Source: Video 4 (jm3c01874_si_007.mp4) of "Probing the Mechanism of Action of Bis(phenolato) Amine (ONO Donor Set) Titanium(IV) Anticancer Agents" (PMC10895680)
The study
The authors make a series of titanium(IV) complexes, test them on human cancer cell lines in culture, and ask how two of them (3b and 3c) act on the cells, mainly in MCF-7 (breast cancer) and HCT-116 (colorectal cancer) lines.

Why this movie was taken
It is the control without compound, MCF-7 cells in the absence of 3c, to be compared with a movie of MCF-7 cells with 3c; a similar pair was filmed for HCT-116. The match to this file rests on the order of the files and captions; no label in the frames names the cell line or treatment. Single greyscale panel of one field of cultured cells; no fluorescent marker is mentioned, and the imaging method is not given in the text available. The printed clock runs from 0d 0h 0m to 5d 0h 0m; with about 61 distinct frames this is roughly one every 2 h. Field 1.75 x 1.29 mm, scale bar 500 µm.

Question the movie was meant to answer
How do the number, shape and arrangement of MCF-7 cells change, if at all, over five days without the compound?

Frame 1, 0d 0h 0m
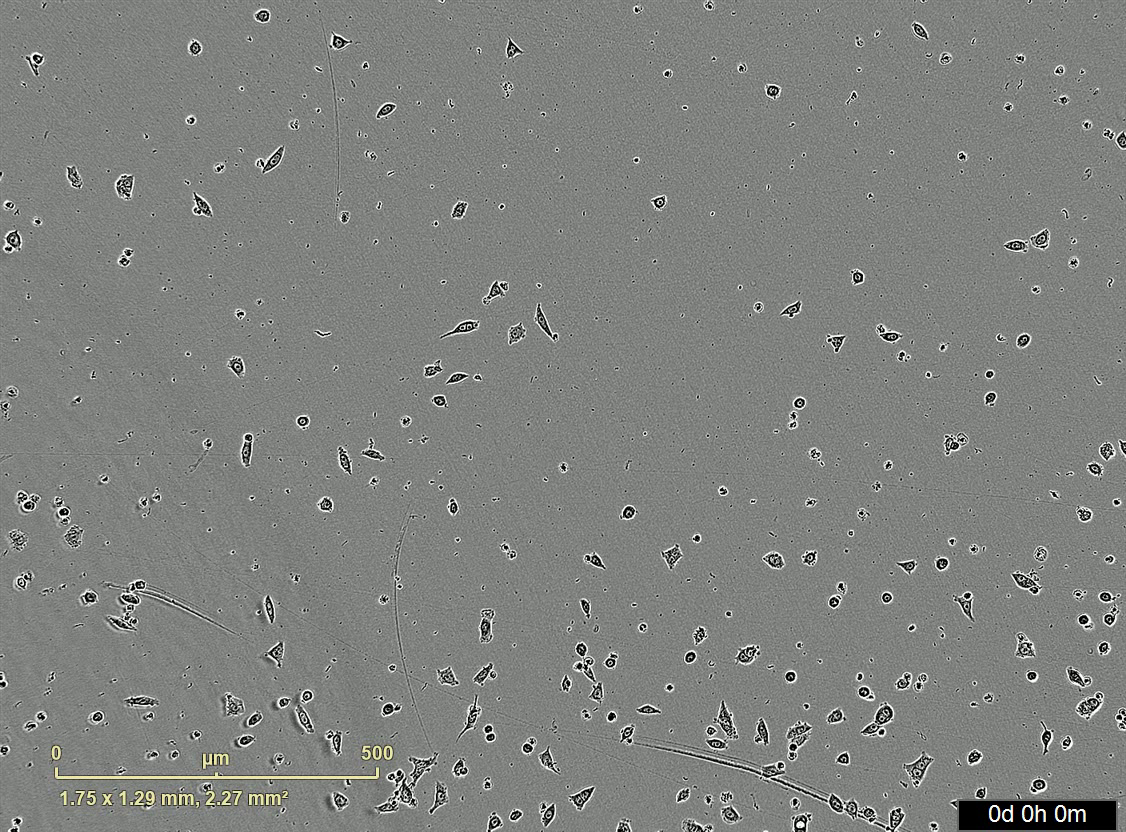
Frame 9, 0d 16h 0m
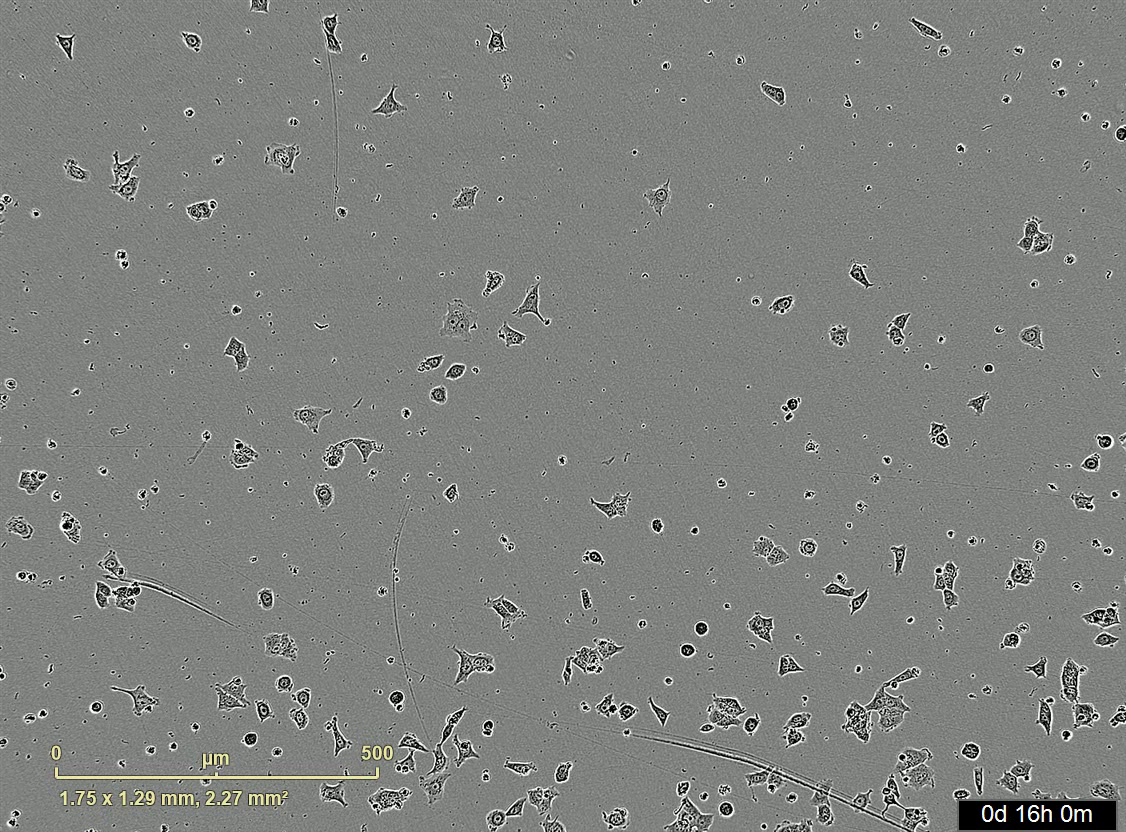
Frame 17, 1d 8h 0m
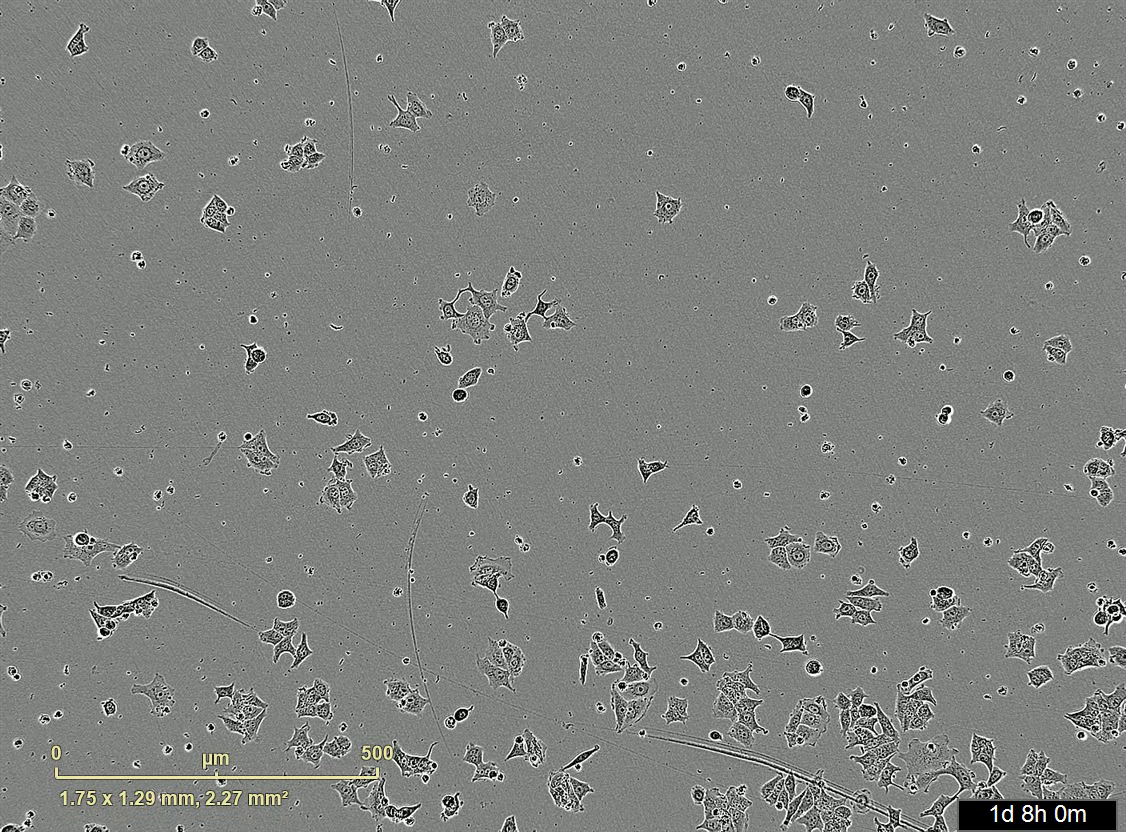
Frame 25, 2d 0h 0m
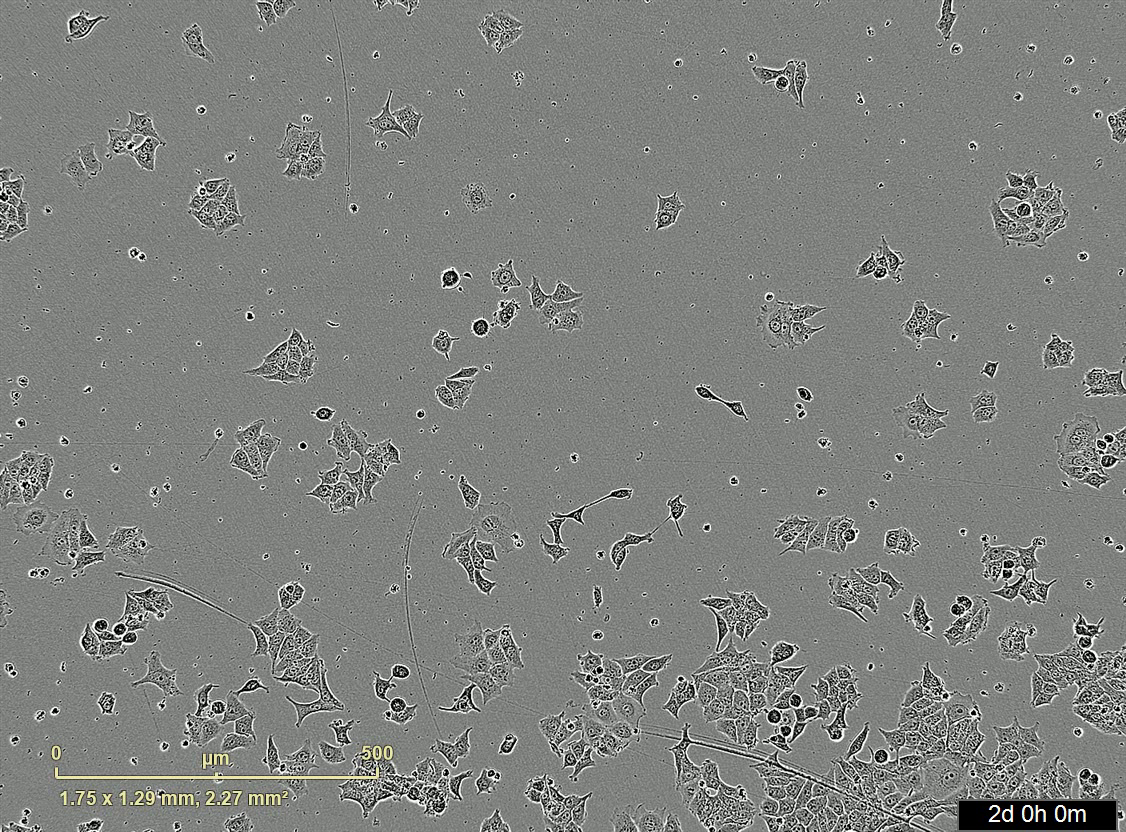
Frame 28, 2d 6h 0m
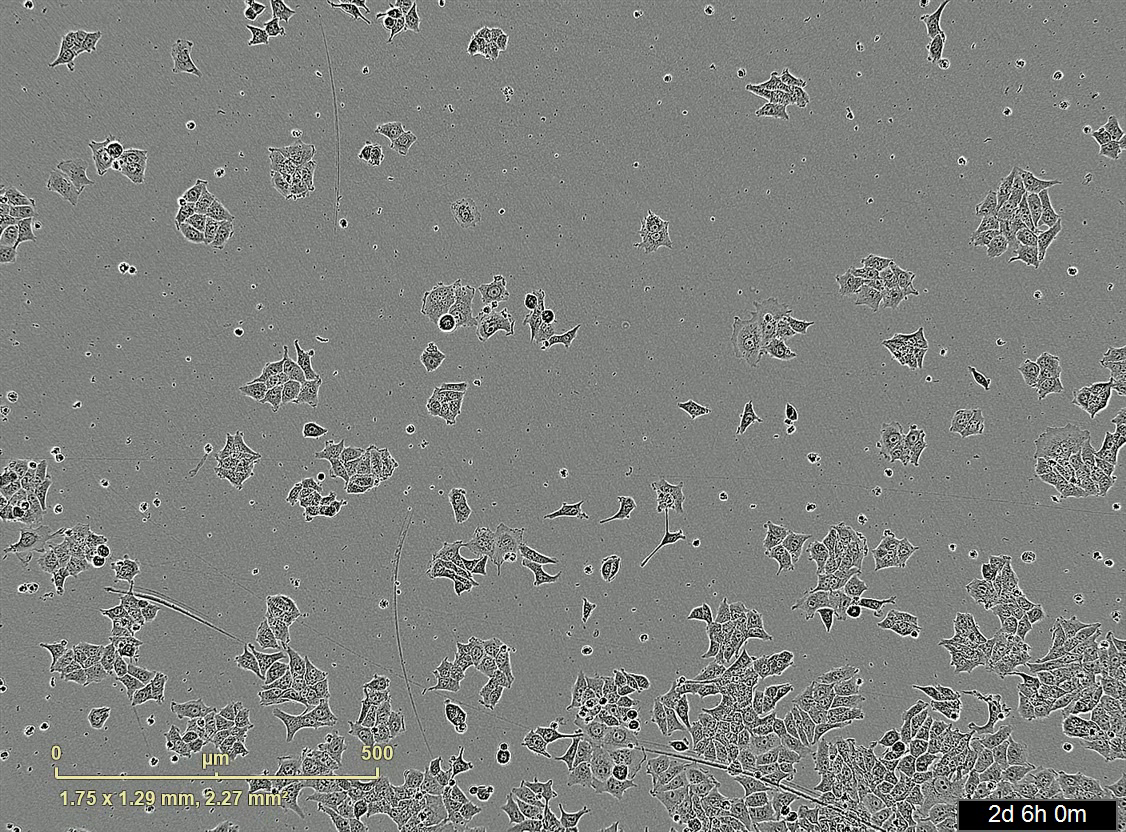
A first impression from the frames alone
A slow, large and nearly immobile state appears to pass from mother to both daughters. Frames show: a single cell at about this site from the start, apparently undivided until 1d 18h. Its daughters become broad, thin patches that hardly move and next round at 4d 2h and 4d 12h. Other traced cells divide after about 12–16 h. The notes stress the 56 and 66 h daughter intervals. The addition is that the mother also seems to have waited at least 42 h. Inference: a heritable slow state, perhaps linked to polyploidy, stress or large size, from which cells still divide. Such cells matter in a drug study because slow cycling can protect against compounds acting on dividing cells. Delayed recovery from seeding could explain the mother alone.

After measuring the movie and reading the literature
Two slow sister cells from one late-dividing mother
In an untreated cancer culture one cell waited 42 hours before dividing and both of its daughters then spread out and took 56 and 66 hours to divide; slow sisters like these are already known, and this single lineage cannot show that the mother passed the slow state on.

What cannot be tested comes first. The mother's birth was not filmed, the granddaughters are followed for only 12-22 h, no molecular marker was imaged, and there is no replicate: the HCT-116 control film is identical to this MCF-7 control in all 62 frames, so even the cell line is uncertain. Treated cells die too early to compare.

The lineage itself is real. A lone cell is present from the first frame and divides at 42 h. Its two daughters flatten in empty space and divide at 98 h and 108 h, 56 h and 66 h after birth. Nothing enters the area, so a tracking error is very unlikely.

Parts of the description fail. The mother began among the smallest founders (894 um2; third smallest of 13) and became large only before division, and her speed, 1.6 um/h, was ordinary. The stated 12-16 h norm is too short: ordinary daughters took about 18 to 36 h. The slow daughters remain outliers.

Does slowness pass from the mother? Three of 14 founders waited at least 42 h, but only this one gave daughters that could be timed. Two of 10 timed lineages had slow daughters, and the other slow pair, undivided for at least 66 h, came from a founder with an ordinary 28-30 h wait. Founders that waited 30-34 h had daughters of ordinary speed. The link between founder wait and daughter interval was not significant (p=0.09; p=0.23 without this lineage). So passage from mother to daughters is one case, not a pattern.

Likeness of sisters is better supported. In 6 of 6 pairs that I could read, both sisters were slow or both ordinary. Two other lineages may hold unlike sisters but could not be assigned, so the count favours readable pairs.

The best reading is spontaneous slow cycling shared by sisters, with wide spreading as a likely consequence of long interphase. Later division argues against senescence. The cause is untested.

The source paper reports only bulk growth and describes the film as normal growth. The nearest paper, Min and Spencer, already states that slow cells tend to have slow daughters and that slow daughters have mothers with longer cycles. Barr and colleagues report twin arrest without drug, and also single arrest. Lineage trees show that mother-daughter correlation fades quickly. Untreated MCF7 tracking finds rare cycles over 40 h. Only the length in one lineage is left as new. The duplicated control film is the more useful thing to report.

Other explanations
1. Mother delayed by recovery from seeding or simply caught early in a long cycle, daughters slow for a new reason. For: she starts small and spreads gradually. Against: 11 of 14 founders with the same seeding divided by 34 h. About 45%.
2. Chance coincidence of a long founder wait with a slow sister pair, in a lineage picked for being striking. For: correlation not significant; the second slow pair followed a 28-30 h wait, while a founder with a 30-32 h wait had a daughter interval of about 19 h and one with 34 h had 28/28 h. About 25%, overlapping with rival 1.
3. Isolation slows cells. For: the slow cells I found were in the sparse upper half, but that is also the only part I tracked. Against: lone founders nearby had daughters at 18-22 h. About 15%.
4. Polyploidy or senescence. For: very large flat cells exist elsewhere. Against: these daughters look mononucleate, are smaller than those giants, and divide. DNA content unmeasured. About 10%.
5. Tracking error or splice. Excluded by frame-by-frame isolation and debris registration.

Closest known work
Nearest: PMC6433297 (opened), Min and Spencer 2019. States that cells that pass through the CDK2-low state and divide are more likely to have CDK2-low daughters, that such daughters have mothers with longer intermitotic times, that the slow state is heritable beyond one generation, and that it protects under stress. Same: the whole claim. Differs: reporters, many cells, MCF10A; here label-free and one lineage. Left as new: only the length (56 and 66 h) in one lineage of an uncertain cancer line.
PMC5364389 (opened): without drug 10 of 64 (16%) sister pairs were twin-arrested, G1 length correlates between sisters (R=0.53), traced to mother-cell events and p21; but 9 of 64 were single arrests, so unlike sisters also occur.
PMC7018508 (opened): sister cycle lengths are similar while mother-daughter correlations fade quickly, which speaks against simple mother-to-daughter passage of cycle length.
PMC13082645 (opened): label-free MCF7 lineages; unirradiated median 24 h, normal 10-40 h, rare control cells over 40 h.
PMC10659931 (opened): enlarged MCF7 and RPE1 cells raise p21 and may fail to re-enter the cycle, after drug-induced arrest.
PMC10359942 (abstract only): mother-set daughter quiescence under glucose withdrawal.

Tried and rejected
Replication in the second control: same film content, zero difference in 62 of 62 frames. Testing slow lineages in treated films: cells die. First registration failed on a library argument; replaced by a correlation shift checked on debris; its lowest frame-to-frame correlation was only 0.19, but debris jitter was small. Splitting the touching daughters by threshold worked in few frames, so their separate early speeds are not claimed. Founder-daughter correlation: not significant. Global area curve: crude threshold with debris and scale-bar background, not used. Polyploidy as cause: no support in these cells. Two possible unlike-sister lineages could not be resolved.

